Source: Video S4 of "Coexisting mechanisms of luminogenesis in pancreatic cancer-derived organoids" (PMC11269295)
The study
The authors grow branched organoids from primary mouse pancreatic ductal adenocarcinoma cells (Ptf1a-Cre/+; Kras-G12D/+), seeded as dilute cell suspensions in collagen I gels. They film the organoids over days to learn how initially solid branches become hollow, using live imaging, stainings and drugs.

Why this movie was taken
It is a close view of branches of one organoid during the stages the authors call the Thickening and Lumen formation phases (days 9 to 12). No drug treatment is mentioned. It is a single panel: one bright-field plane, drift-corrected, in greyscale with no fluorescent marker shown, so parts of the organoid may lie out of focus. One image was taken every 67 min 19 s; the printed clock (hh:mm:ss) runs from 00:00:00 to 66:11:41. Scale bar 200 µm. White, yellow and red arrows are marks added by the authors, not part of the sample.

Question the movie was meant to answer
What changes, if any, occur inside a branch over these days, where along it, and in what manner over time?

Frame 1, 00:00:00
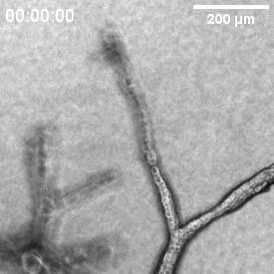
The organoid is a clone-like epithelial structure built by Kras-mutant pancreatic ductal cancer cells, which have grown from a dilute suspension into branches embedded in collagen I. Each branch is a cord of cells held together by cell-cell junctions and gripping the surrounding matrix. In other ductal epithelia, such cords become tubes when cells polarise, build apical surfaces facing inward and secrete fluid between them, or when central cells die. Ion transport draws in water, and tight junctions keep it there, so small cavities can grow and fuse. The movie asks whether and where this happens here, and whether opening is steady or punctuated.

At the start, the branches look essentially solid. The forked branch in focus is slender, roughly 30 µm across in its thinner arm, and packed with small cell outlines from edge to edge, with no continuous clear channel along its axis. Two rounded profiles, about 15–25 µm wide, sit in series partway along that arm. They could be rounded cells, perhaps preparing to divide, or very small early cavities; without an apical or nuclear marker, only their later behaviour can tell. The arm's far tip and the neighbouring branches lie out of focus, so their interiors cannot be judged.

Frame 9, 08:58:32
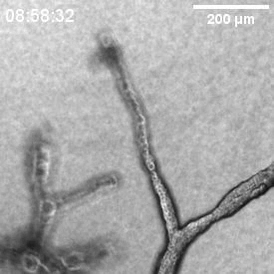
The cancer cells are making the fork's broader arm denser before any clear opening. Its swollen segment widens only modestly, from roughly 45 to 50 µm over nine hours, while the neck nearest the fork stays narrow. The larger change is optical: the segment's interior passes about 0.8 of the light of the surrounding gel at the start and about 0.6 by now, although the gel itself stays equally bright. Cells probably add layers or granular contents, which scatter more light; a change of focus could contribute, and bright field shows neither division nor apical polarity. No clear axial space appears.

The slender arm stays thin and gains little length. Of its two rounded profiles, only one distinct ring, about 15–20 µm wide, remains, near where they sat. Neither has grown into a lasting larger cavity, so rounded cells look somewhat more likely than expanding lumens, though the change could also reflect focus.

In the neighbouring upright branch, an elongated, clear-edged compartment crossed by rungs resolves near the tip from about 7 h, and ring-like outlines grow clearer at its junctions. These could be lumens already present, but the whole branch sharpens too, so the frames do not show them forming.

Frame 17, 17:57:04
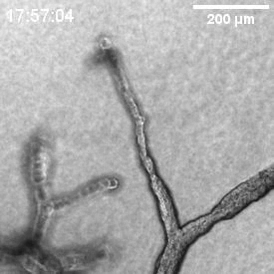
The cancer cells are remodelling the branches from within, but they have not opened a lasting lumen. In the fork's broader arm, the thickened segment gains only a few more micrometres, to nearly 55 µm, and its neck stays narrow. Its interior keeps darkening, to roughly half the brightness of the gel, and becomes coarser and more granular while the long internal contour beside its lower margin fades. Cells are probably packing in several layers or filling the core with granular material, perhaps including dying cells, though no marker here reports death. None of this texture resolves as a clear cavity.

In the slender arm, the remaining ring persists to about 13 h, then becomes a narrow lens at the same site, with no sign of progressive inflation.

In the neighbouring branch, the ring at the side-branch junction weakens after about 13 h but stays faintly outlined. Near the organoid's base, one ring narrows into a lens while another persists. These small compartments may be changing shape, yet the side-branch tip sharpens over the same period, so a shift in focus could explain the changes equally well. The elongated compartment near the upright branch's tip also remains, with its rungs clearer, which suggests cells or septa still divide it.

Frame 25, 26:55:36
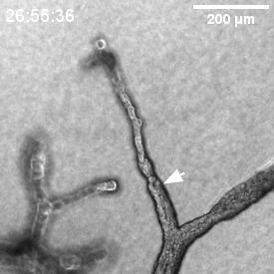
The slender arm is now thickening in segments, and candidate first cavities appear at the site the authors mark from 19 h. Just fork-side of a sharpening constriction, the arm reaches roughly 37 µm, and by about 26 h two rounded profiles some 15–20 µm across lie close together, one in the notch and one beside the opposite margin. They could be microlumens, where neighbouring cells have built apical surfaces and begun secreting fluid between them, but rounded, dividing or dying cells would look similar. Continued growth or fusion would favour lumens.

Just beyond the constriction, the earlier lens gives way to a wider, granular segment, so cells appear to thicken that stretch rather than inflate the old ring.

At the neighbouring side-branch tip, the small end ring gives way to a clear, elongated compartment about 40–50 µm long. Small spaces may have merged there, though a focus change could reveal the same shape.

The fork's broader arm still shows no clear cavity. It widens a little further and darkens to less than half the gel's brightness. The slender arm's base darkens too, from about 0.85 to 0.67 since 18 h, so denser tissue is building up on both sides of the fork.

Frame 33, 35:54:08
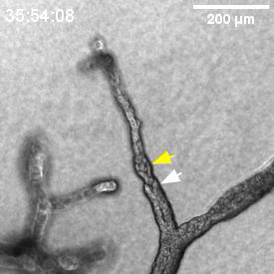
The slender arm changes abruptly at a second site. Just tipward of the constriction, cells widen the segment from about 38 to 41 µm between 30 and 33 h, and within two frames its interior darkens from about 0.8 to 0.56 of the gel's brightness as several small round, dark-centred profiles crowd it. The arm on either side barely changes over those two frames, so a focus shift cannot explain it. The profiles then persist without merging. A cluster of microlumens swelling together would fit the sudden added width; clustered dying or dividing cells would look similar, although division should not last this long.

Beside the constriction, the two earlier rounded profiles lose their outlines by about 32 h. An elongated clear pocket, about 10 by 20 µm, then holds against the notch-side margin, the most stable candidate cavity here so far.

Toward the fork, a broken dark line becomes clearer along the arm's axis. In this organoid system, "fault lines" precede microlumens (PMC9445099), so this may be such a seam, but it is not an open channel.

The side-branch tip keeps its clear compartment. The fork's broader arm keeps thickening, by several micrometres, and darkening; in other organoids of this study, darkening cores coincided with caspase-3 signal, so cell death may contribute.

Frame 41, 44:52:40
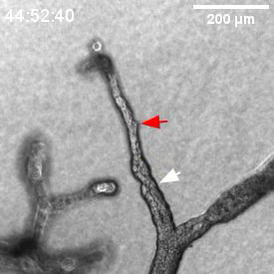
The slender arm loses its second cluster of profiles abruptly. Tipward of the constriction, the crowded dark-centred profiles persist to about 40 h, then vanish in one frame at 41.5 h, when the segment brightens and its mean width drops by about 6%. The arm on either side hardly narrows. This fits microlumens that collapsed and released fluid, perhaps through leaking junctions or a local squeeze; loss of dying cells remains possible. The segment keeps most of its width, so collapse removed only a small part of the thickening. One clear profile, about 10 µm across, stays at its notch-side margin.

Further tipward, a small side bulge darkens for a single frame at about 44 h with a rounded outline inside, then partly recovers, so any opening there is also brief. The authors switch arrow colour at both sites, probably marking this loss.

Fork-side of the constriction, the clear pocket persists and becomes more lens-shaped, so not every candidate cavity is short-lived. A lens about 15 µm long appears in the broader arm's neck, while the segment beyond keeps thickening and stays dark. The side-branch compartment persists but looks less evenly clear.

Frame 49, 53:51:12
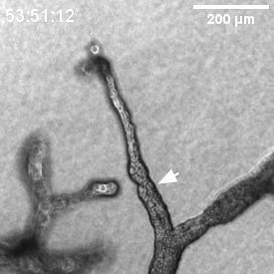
The slender arm repeats its pattern of brief change and loss, now further toward the tip, while more stable spaces sit at the constriction. Beyond the earlier side bulge, a small rounded profile about 10–15 µm across stands out at 46 h as that stretch dims for one frame; by 47 h it has broken into smaller outlines and the authors change the arrow colour. A microlumen that leaked or was squeezed shut would explain this, as would a rounded cell finishing division. Thin clear streaks line that stretch, possibly slits between apical surfaces, but without an established continuous channel.

At the constriction, cells round the tipward segment into a bulb and widen it gradually from about 43 to 47 µm. The clear profile at its notch-side margin persists throughout, too long for a rounded mitotic cell. Fork-side of the deepening notch, the clear pocket holds to about 50 h, then shrinks and is crossed by dark walls by 52–54 h. Cells may be moving across it, or it may be losing fluid.

The lens in the broader arm's neck disappears as that arm thickens and darkens further. The side-branch compartment persists with a ring inside, perhaps a rounded or shed cell.

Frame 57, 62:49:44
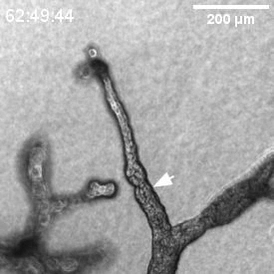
The slender arm reshapes the spaces beside the constriction, still on the scale of single cells. Just fork-side of the notch, a rounded profile about 15–20 µm across stands out at 54–55 h while the older clear pocket is nearly gone; from about 56 h narrow, elongated gaps take over that margin and persist. A microlumen could have spread into slits between apical surfaces; a dividing cell would also fit the first step, but less easily the lasting gaps.

Tipward, cells widen the bulb slowly toward 50 µm while its interior gradually resolves into several clear profiles split by dark walls, alongside the one that has persisted since about 41 h. These may be separate microlumens with cells still between them; they have not fused. Further out, the bumpy margin smooths, but the thin streaks still form no proven channel.

In the side-branch tip, the internal ring and the clear compartment both fade by about 58 h, leaving a waisted bulb filled with small outlines. The compartment may have collapsed or been filled by cells as they reshape its wall, though tissue thickening above it could also hide it.

The broader arm thickens further, its neck included, and now passes only about a third of the gel's light, with no clear lumen.

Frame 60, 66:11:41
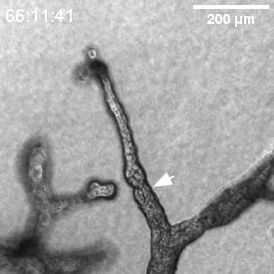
The slender arm ends the movie with small spaces or cell outlines persisting around the constriction, and no continuous lumen. Over these 3.4 h the bulb stays near 50 µm wide, and its few clear profiles keep their positions with dark walls between them; one of them has now lasted about 25 h. Mitotic rounding in other mammalian cells usually lasts about an hour, so this persistence makes dividing cells unlikely. Separate microlumens still divided by cells would fit, but so would well-outlined, tightly packed cells. Just fork-side of the notch, the elongated gaps remain beside the margin and sit within a slightly clearer oval contour, perhaps apical surfaces held apart by a little fluid, but they neither inflate nor join the bulb.

The side-branch tip stays waisted and filled with small outlines; its earlier clear compartment does not return. The broader arm ends about 40% wider than it began and much darker, still without a clear cavity. Over the whole movie, tissue thickens and darkens gradually while candidate cavities behave in two ways: some vanish within one frame, others last many hours without growing. Opening here is therefore local and intermittent rather than one steady inflation.

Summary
Kras-mutant pancreatic cancer cells form adherent cords in collagen I. Such cords can hollow if neighbouring cells build apical surfaces, secrete fluid between them and seal the space with tight junctions. At 0 h the focused branches look solid. The broader arm thickens throughout, by about 40% (outer width from about 63 to 90 µm), and its interior darkens from about 0.8 to one third of the gel's brightness. The slender arm follows: its base widens from about 35 to 47 µm, and just tipward of the constriction a bulb reaches 50 µm by 66 h. Division, cell growth or rearrangement probably drives this, though none is resolved.

Candidate cavities, roughly one cell wide, appear beside the constriction by 26 h. In the next segment, dark-centred profiles appear within two frames at 31–33 h as it widens, then vanish in one frame at 41.5 h as its mean width drops about 6%. Similar single-frame changes follow further tipward at 44 and 46 h. Two spaces last longer: a pocket fork-side of the notch from about 32 to 50 h, and a clear profile in the bulb from 41 h to the end. The side-branch tip shows a clear compartment from about 27 h that fades by 58 h. No continuous channel forms in the slender arm.

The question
The movie answers partly. Small, separate candidate microlumens arise at several sites along the slender arm while it thickens, especially around the constriction. Some appear and disappear abruptly, others persist for many hours, and none inflates steadily: compare the solid-looking arm at 17:57 with the dark-centred profiles at 35:54, their absence at 44:52, and the clear profiles at 66:11. The sudden loss at 41.5 h, with slight narrowing, is the best sign that a fluid-filled space collapsed. In the same organoid system, microlumens nucleate, swell and fuse into one duct (PMC9445099); here the movie ends before fusion. The authors' arrows guide attention to these sites but do not identify the structures. One bright-field plane without apical, junction or nuclear markers cannot exclude rounded or dying cells, and slow focus drift affects the neighbouring branches.

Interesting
1. The slender arm thickens while shortening. From fork to blurred tip it loses about 5% of its length, as its base widens by about a third. Branches at this stage stop elongating and contract their matrix (PMC9445099), so axial contraction could contribute, but shortening this small cannot supply the added volume, so cells probably grow or multiply too. Confidence is moderate, since tilt could shorten the projection. Track nuclei and collagen beads in 3D, with and without myosin inhibition.

2. The constriction persists while cells on both sides thicken. Local actomyosin or stiff collagen might restrict widening and keep microlumens apart. The notch is clear; its cause is a guess. Image myosin and collagen, then cut each by laser and watch for widening or fusion.

3. The broader arm darkens without opening, while the slender arm shows clear or briefly dark spaces. In other organoids of this study, darkening cores coincided with caspase-3 signal, so the two arms could be on different routes: cell death in the thick arm, fluid between cells in the thin one. Confidence is low, since thicker tissue also looks darker. Image a caspase-3 reporter and a fluid dye in both arms, and compare darkness at equal thickness.

